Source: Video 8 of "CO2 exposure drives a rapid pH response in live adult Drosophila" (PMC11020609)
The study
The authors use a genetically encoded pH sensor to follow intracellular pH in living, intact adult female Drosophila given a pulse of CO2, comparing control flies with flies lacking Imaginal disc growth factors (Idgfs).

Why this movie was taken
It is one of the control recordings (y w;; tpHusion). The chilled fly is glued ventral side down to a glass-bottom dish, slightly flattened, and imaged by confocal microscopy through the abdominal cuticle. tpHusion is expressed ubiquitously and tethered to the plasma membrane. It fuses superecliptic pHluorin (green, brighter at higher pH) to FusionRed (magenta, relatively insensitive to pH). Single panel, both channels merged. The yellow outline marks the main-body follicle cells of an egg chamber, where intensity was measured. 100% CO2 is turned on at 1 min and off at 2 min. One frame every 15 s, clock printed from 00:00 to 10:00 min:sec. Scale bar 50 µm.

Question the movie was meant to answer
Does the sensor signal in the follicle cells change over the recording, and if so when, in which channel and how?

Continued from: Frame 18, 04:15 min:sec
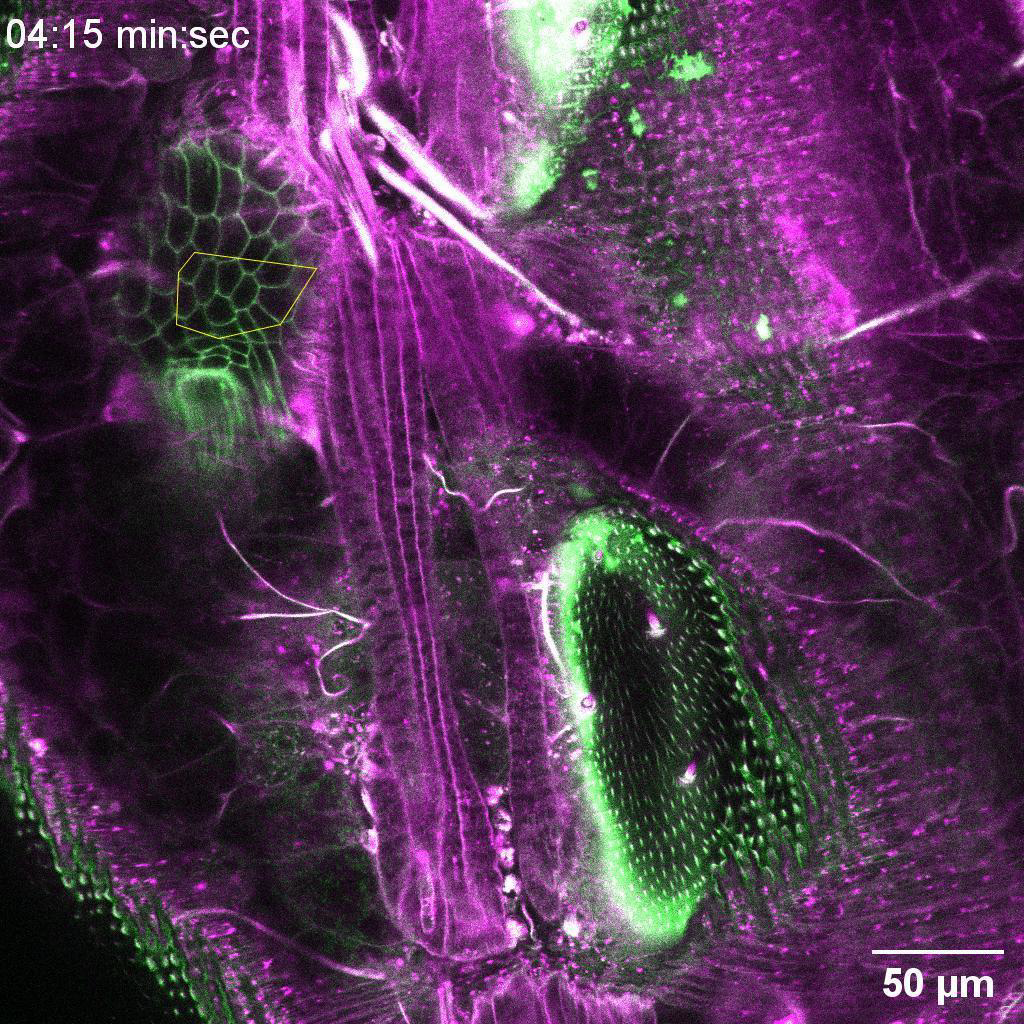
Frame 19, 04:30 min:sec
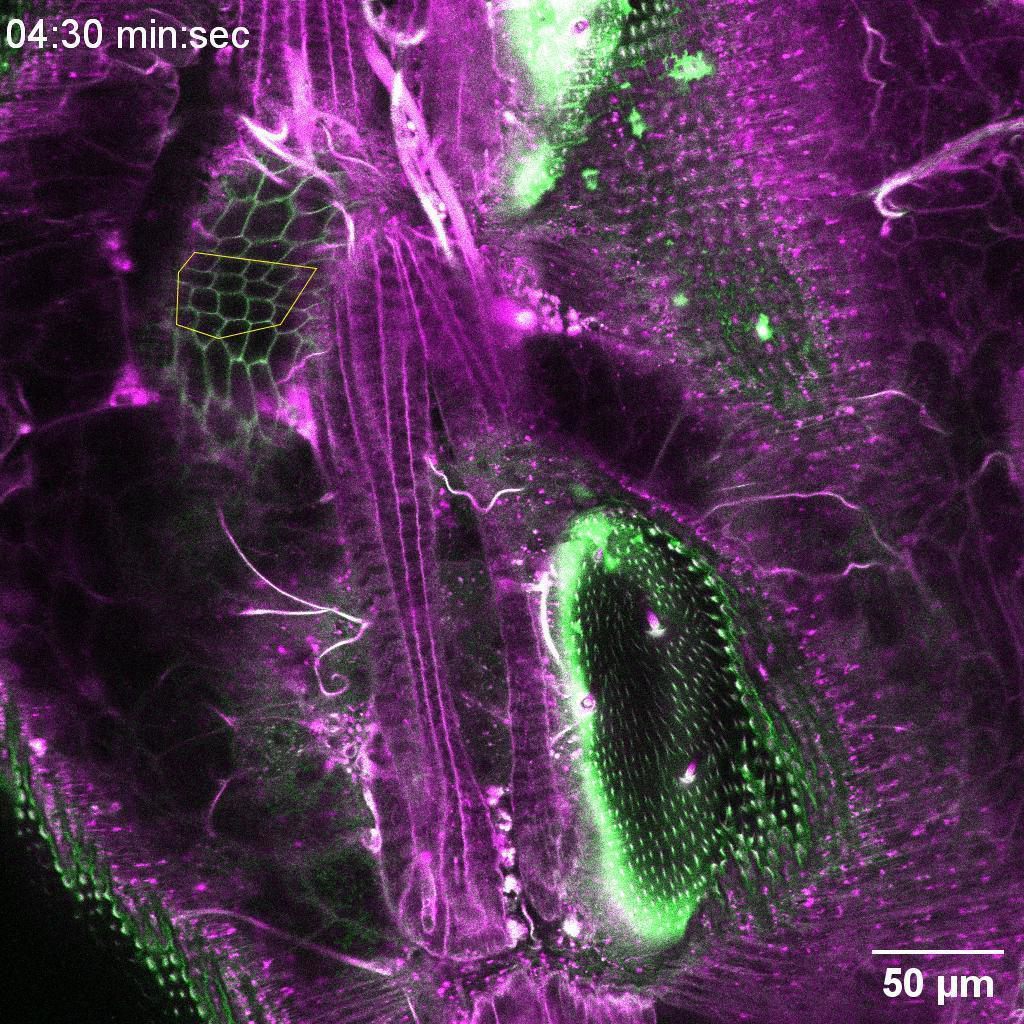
The egg chamber relaxes from its strong squeeze within 15 s, and its follicle cells hold their partly recovered pH. The crowded rows and bright curved end seen at 04:15 are gone. The outlined cells now form orderly, closely packed hexagons, and cells beyond them are only moderately drawn out lengthwise. Reversal this fast, with the sheet still continuous, fits a contraction and release of the ovarian muscle sheath better than cell rearrangement, although the chamber has also slid and may be cut at another depth.

pHluorin still dominates the membranes, narrowly, at about the same strength in the outline. Its loss from the curved end as the shape changes supports my reading that the brightness there came from geometry, not a local pH rise.

On the opposite side of the abdomen, a taut trachea has shifted and now ends in a hook, as if tension on it eased. Cuticle and long muscle fibres barely move, so internal organs on both sides are probably moving, from ovarian, gut or other muscle activity.

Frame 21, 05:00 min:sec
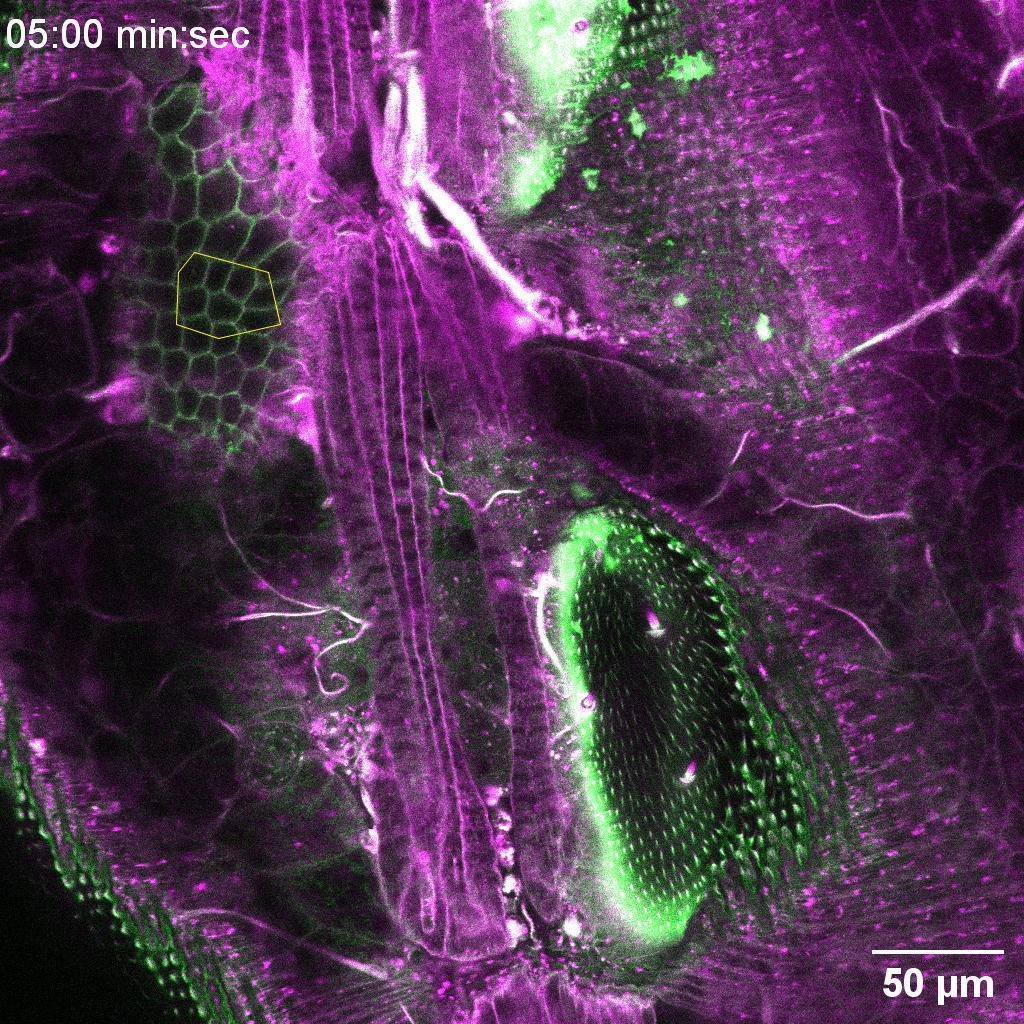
The egg chamber is pulled out of the imaged plane and returns within 30 s, while its follicle cells show no sign of re-acidifying. At 04:45 the outlined region holds no follicle cells: pHluorin and FusionRed membrane signal vanish together, as expected from displacement and unlike the selective pHluorin loss during CO2. A straight FusionRed-rich strand, possibly muscle, appears beside the long fibres, which show a lateral step partway along, probably a twitch faster than the scan. Ovarian sheath, gut and body-wall muscle are all possible drivers.

By 05:00 the continuous epithelium is back, exposing a longer stretch of sheet with broad polygons at one end and smaller, crowded ones at the other. pHluorin still dominates its membranes; the slightly fainter net probably reflects depth.

The hooked trachea across the abdomen has swung and straightened, consistent with tension returning, and the large midline tracheae have shifted too. Strong internal movement therefore continues after CO2 clearance.

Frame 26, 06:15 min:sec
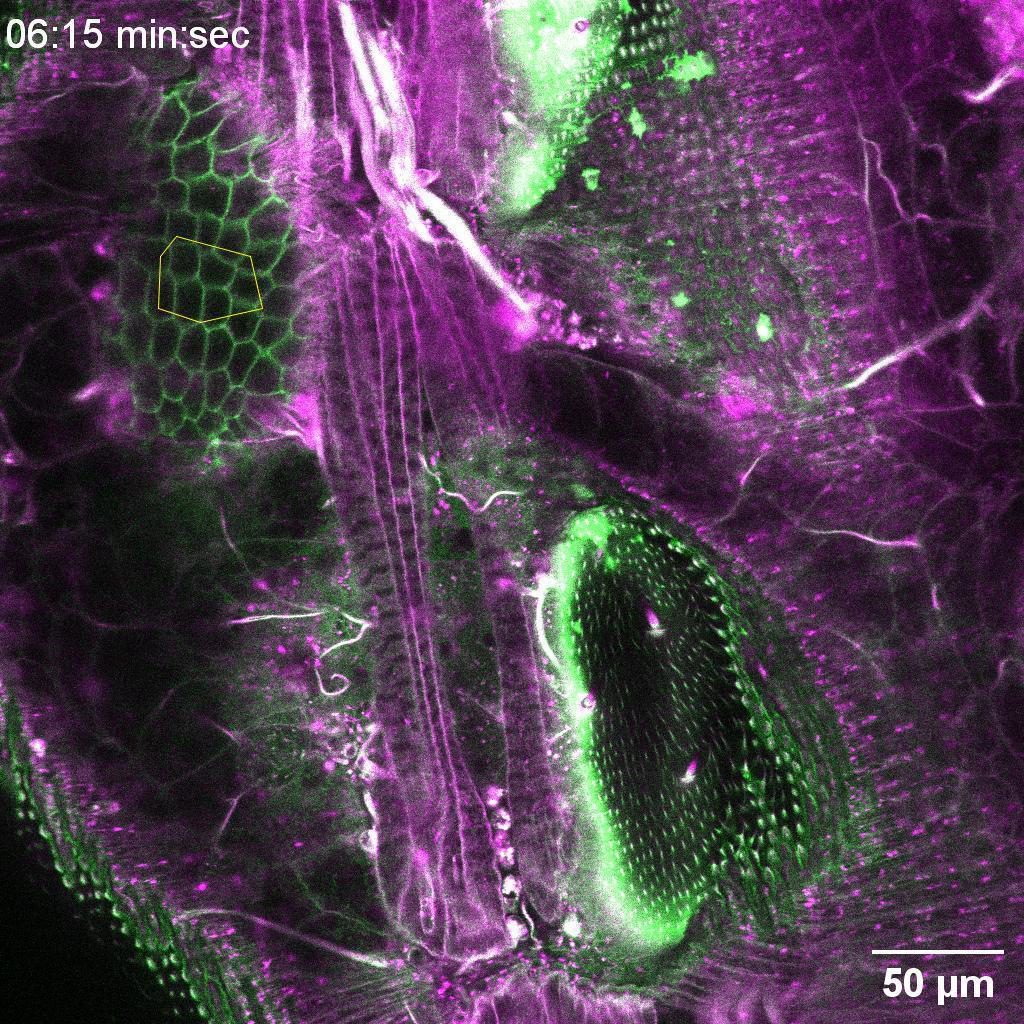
The ovary goes through another round of squeezing and release while its follicle cells continue to regain pH. At 05:15 branched, FusionRed-rich strands cross the egg chamber near one end, and by 05:30 the visible epithelium is pinched into patches with strands between them. They may be ovarian sheath muscle, which in other work circles each ovariole [PMC1526757], but fine tracheal branches look similar here, and folding out of the section could also produce the gaps. The sheet is largely continuous again at 05:45, with cells near that end pulled into long parallel strips; at 06:00 a band is flattened into rows, and by 06:15 broad polygons return. Cells that recover shape this quickly are probably being deformed, not exchanging neighbours.

pHluorin is about a quarter stronger in the outlined membranes at 06:15 than at 05:00 while FusionRed there is unchanged, so depth alone is a poor explanation. Diffuse pHluorin signal also rises in the stationary body wall. Recovery is therefore probably still under way four minutes after CO2 ended, though the outline need not hold the same cells. Tracheae across the abdomen also keep shifting, so movement extends beyond this ovary.

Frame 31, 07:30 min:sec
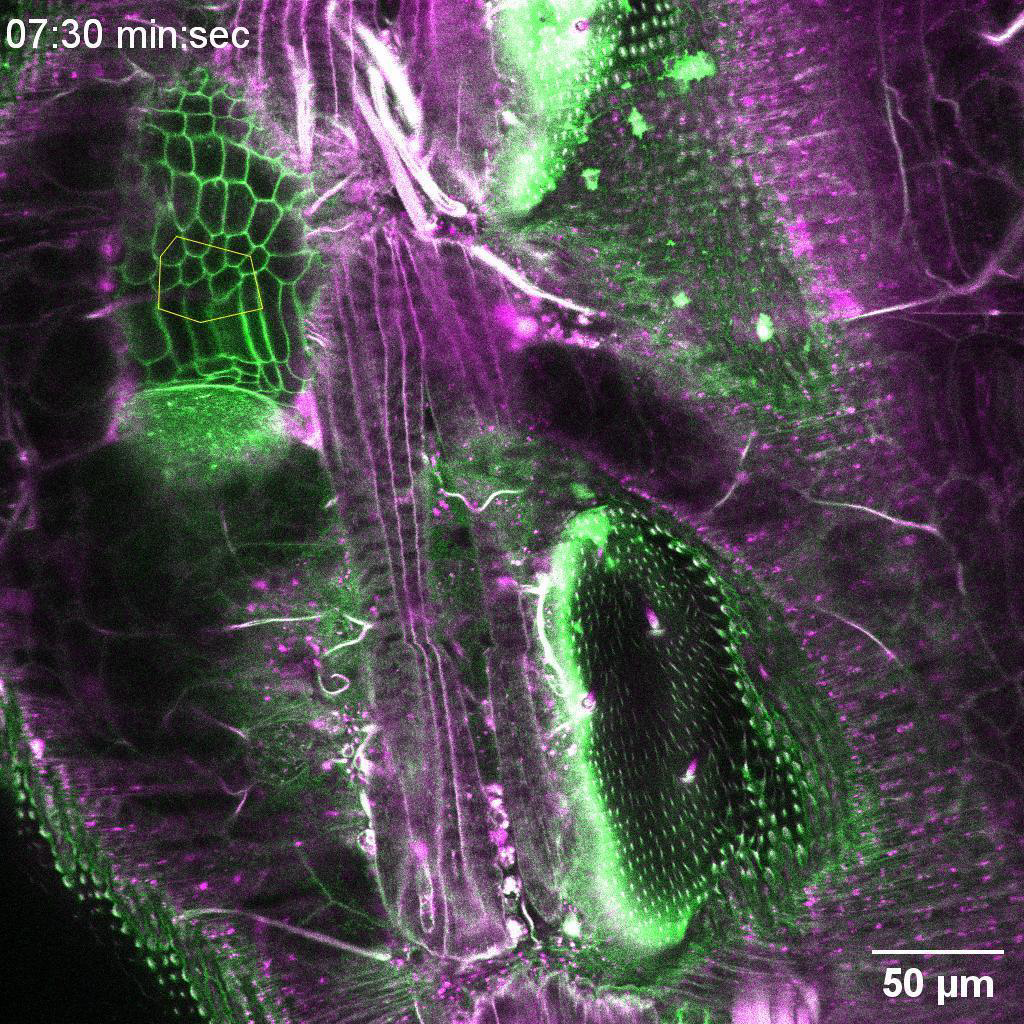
The follicle cells keep regaining pH and approach their starting state while the egg chamber passes from a quiet spell into new contractions. From 06:15 to 06:45 the sheet stays in broad, regular polygons. At 07:00 cells at one end are drawn into long strips while the outlined cells are compressed. By 07:15 they have relaxed, and at 07:30 the stretching appears near the opposite end, beside a few flattened rows. A shifting site of strain fits ovarian sheath contraction: in isolated ovaries, waves cross the outer sheath about six times a minute and each ovariole contracts irregularly, about twelve times a minute [PMC1526757], so sampling every 15 s must miss many cycles.

The smooth edge and granular interior last seen around 04:00 return at 07:30 as a pHluorin-rich dome beyond the flattened rows, perhaps the germline surface or a neighbouring chamber. The long muscle fibres again show a lateral step, probably a twitch during the scan, and tracheae across the abdomen shift.

Between the relaxed sheets of 06:15 and 07:15, pHluorin in the outlined membranes rises by about 15% with FusionRed steady, passing its 00:00 level, and the stationary body wall reaches its own starting pHluorin level by about 07:30. The still brighter strips at 07:30 partly reflect geometry.

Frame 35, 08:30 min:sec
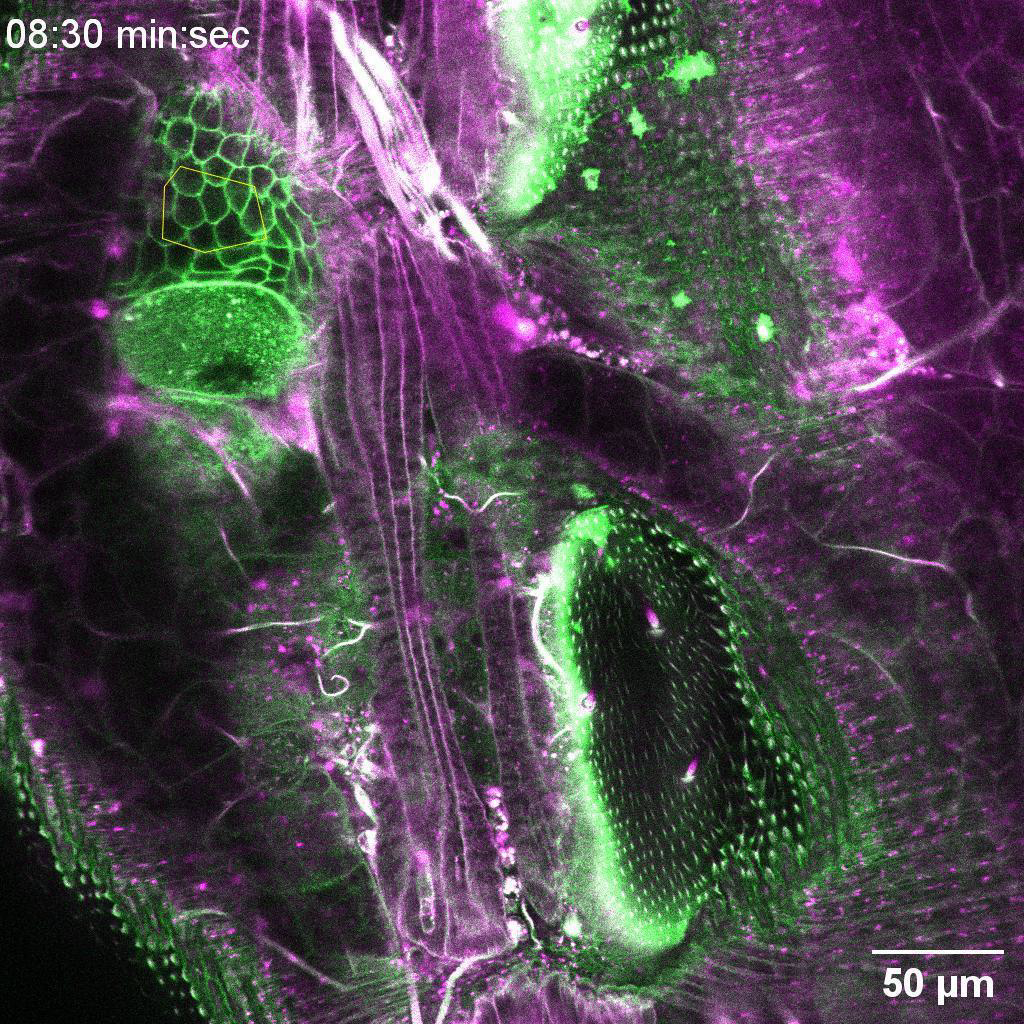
The follicle cells hold their recovered pH while contraction slides and reshapes the egg chamber. By 07:45 the long strips of 07:30 have relaxed into broad polygons; at 08:00 flattened rows appear toward the far end, and at 08:15 cells there are drawn lengthwise and the chamber narrows. By 08:30 the sheet has slid tens of micrometres along its axis, with rows crowded beside the dome, while cuticle stays put. The alternating strain still fits ovarian sheath contraction, though pull from the gut or body wall could add to it.

The slide exposes the dome as a sharply bounded oval some 70 µm wide, with a smooth pHluorin-rich edge, a granular interior, a dark pocket that could be part of a nucleus and no follicle-cell net. In other control flies of this study, large germline cells with the same smooth edge and bright granules lie directly beside the follicle sheet and look like nurse cells, so the dome is probably a nurse cell, of this chamber or a neighbour. Strands beyond it may be sheath muscle or tracheae.

pHluorin dominates the outlined membranes at about the same strength from 07:45 to 08:15 and the body wall no longer gains, so recovery appears to have levelled off. The brighter net at 08:30 coincides with the slide and is hard to separate from depth. Tracheae and FusionRed-rich globules across the abdomen also shift, so movement reaches beyond this ovary.

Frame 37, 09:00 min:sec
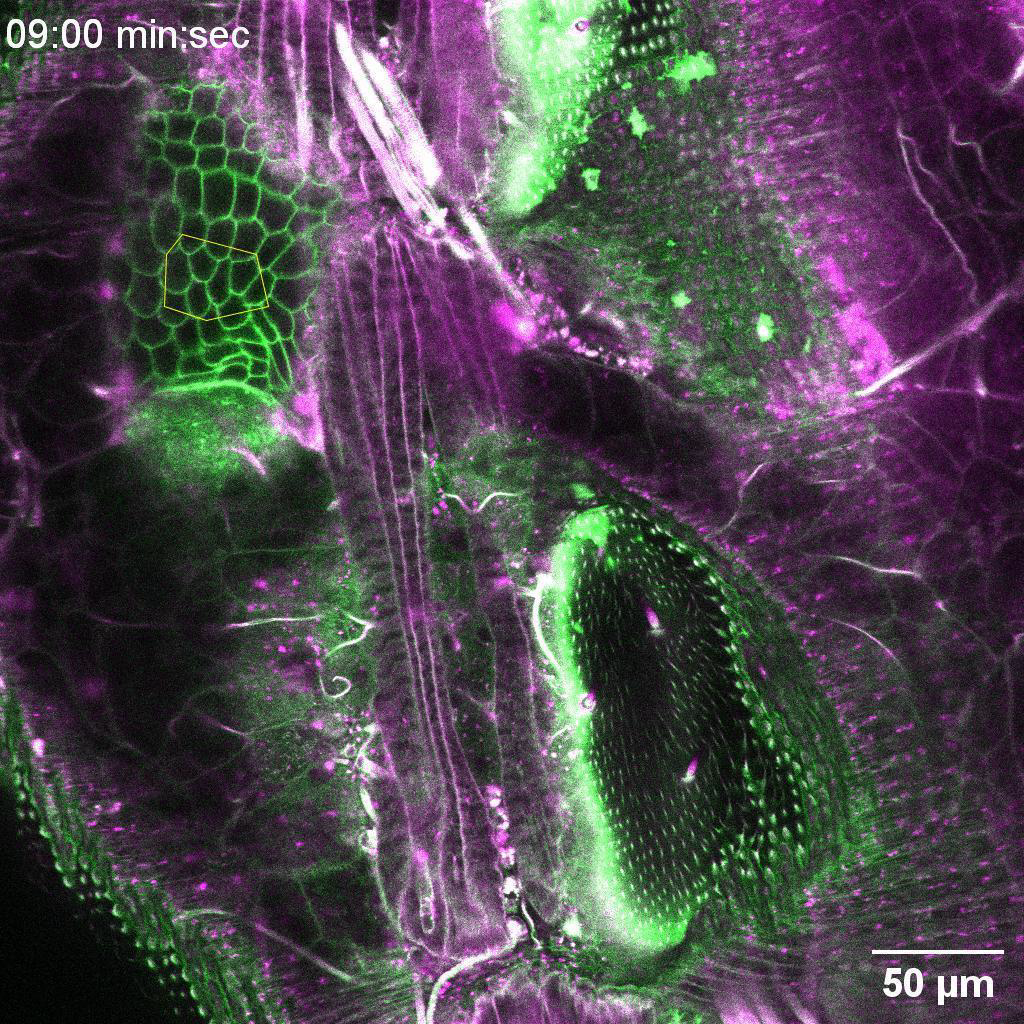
The ovary recoils while its follicle cells keep their recovered pH. Most of the egg chamber's slide at 08:30 is undone within 15 s: by 08:45 it has moved about 30 µm back along its axis, then only slightly farther by 09:00. Cells between the outline and the far end are drawn out lengthwise at 08:45 and stay partly so. Cuticle and long muscle fibres barely move, so the force is internal, probably sheath contraction and release, or pull from neighbouring organs.

The flattened rows beside the dome persist through the slide and return. They may therefore be sustained crowding or a real regional cell shape, not only a passing squeeze as I read such rows earlier; follicle cells bordering a nurse cell could differ in this way. The dome shows less of its surface after the return but keeps its bright edge and granular interior, and it moves back with the rows, so the two are probably attached.

pHluorin still dominates the outlined membranes; their slight dimming is no larger than earlier movement-related variation, and the stationary body wall is steady, so the pH plateau holds. Tracheae across the abdomen shift again.

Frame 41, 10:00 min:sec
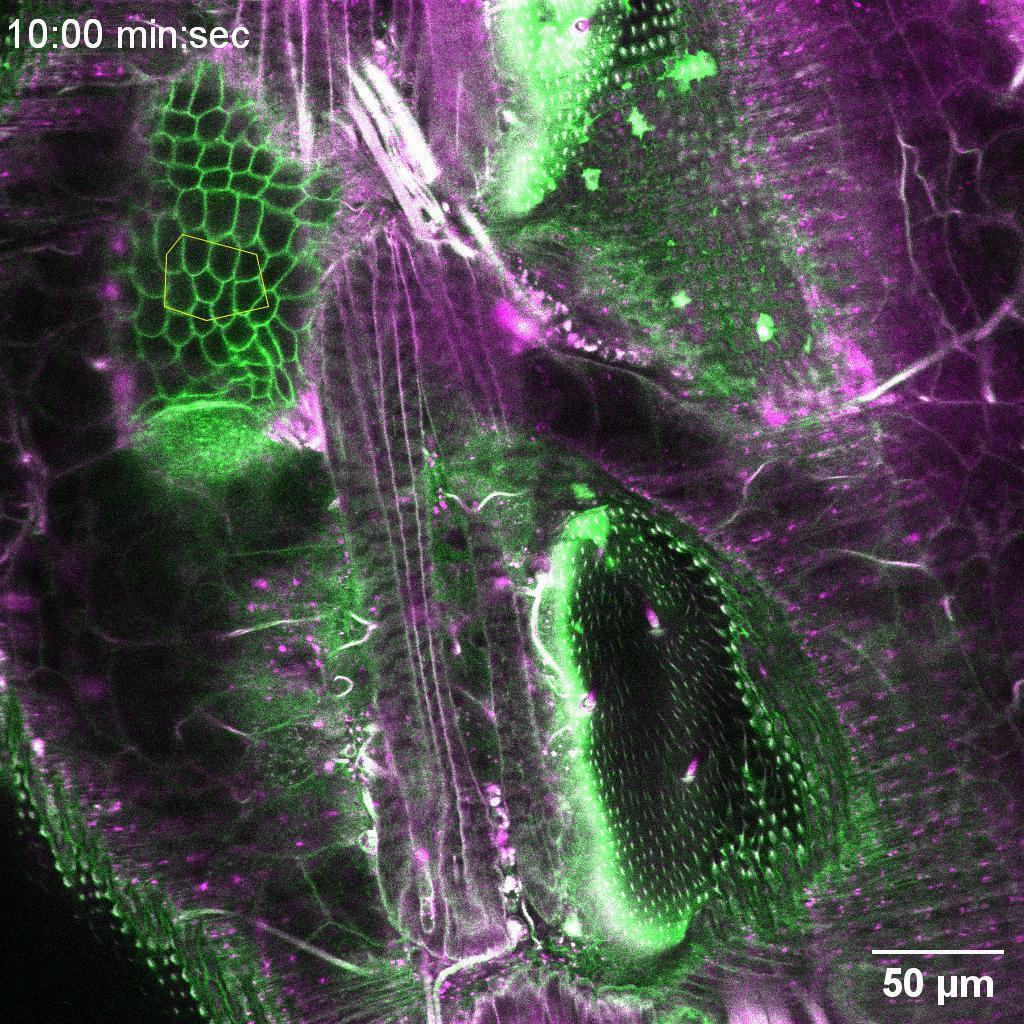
The follicle cells end the recording at recovered pH while the ovary keeps cycling between stretch and release. Cells toward the chamber's far end are pulled into long strips at 09:15, shorten at 09:30, lengthen again at 09:45 and largely relax by 10:00, with the sheet continuous throughout. At 09:45 cells on the midline side are also drawn to points. The thick midline tracheae distort in the same two frames as the strips, so ovary and tracheae are probably pulled together, by sheath contraction or a neighbouring organ. The 15 s sampling may hide faster cycles.

The crowded rows beside the dome loosen by 10:00 into small irregular polygons, so compression contributes to their shape. The dome keeps its granular interior and moves with those rows, which favours an attached structure, probably a nurse cell.

pHluorin still dominates the outlined membranes eight minutes after CO2 ended. The acidification was therefore reversible: it was clear in the follicle cells about 15 s after CO2 came on and deepest around 01:45–02:00. By 03:30 it had only partly reversed, and pHluorin in follicle cells and body wall regained its starting level at about 07:00–07:30. The follicle net ends somewhat brighter than at the start, but exact pH cannot be judged from the merge.

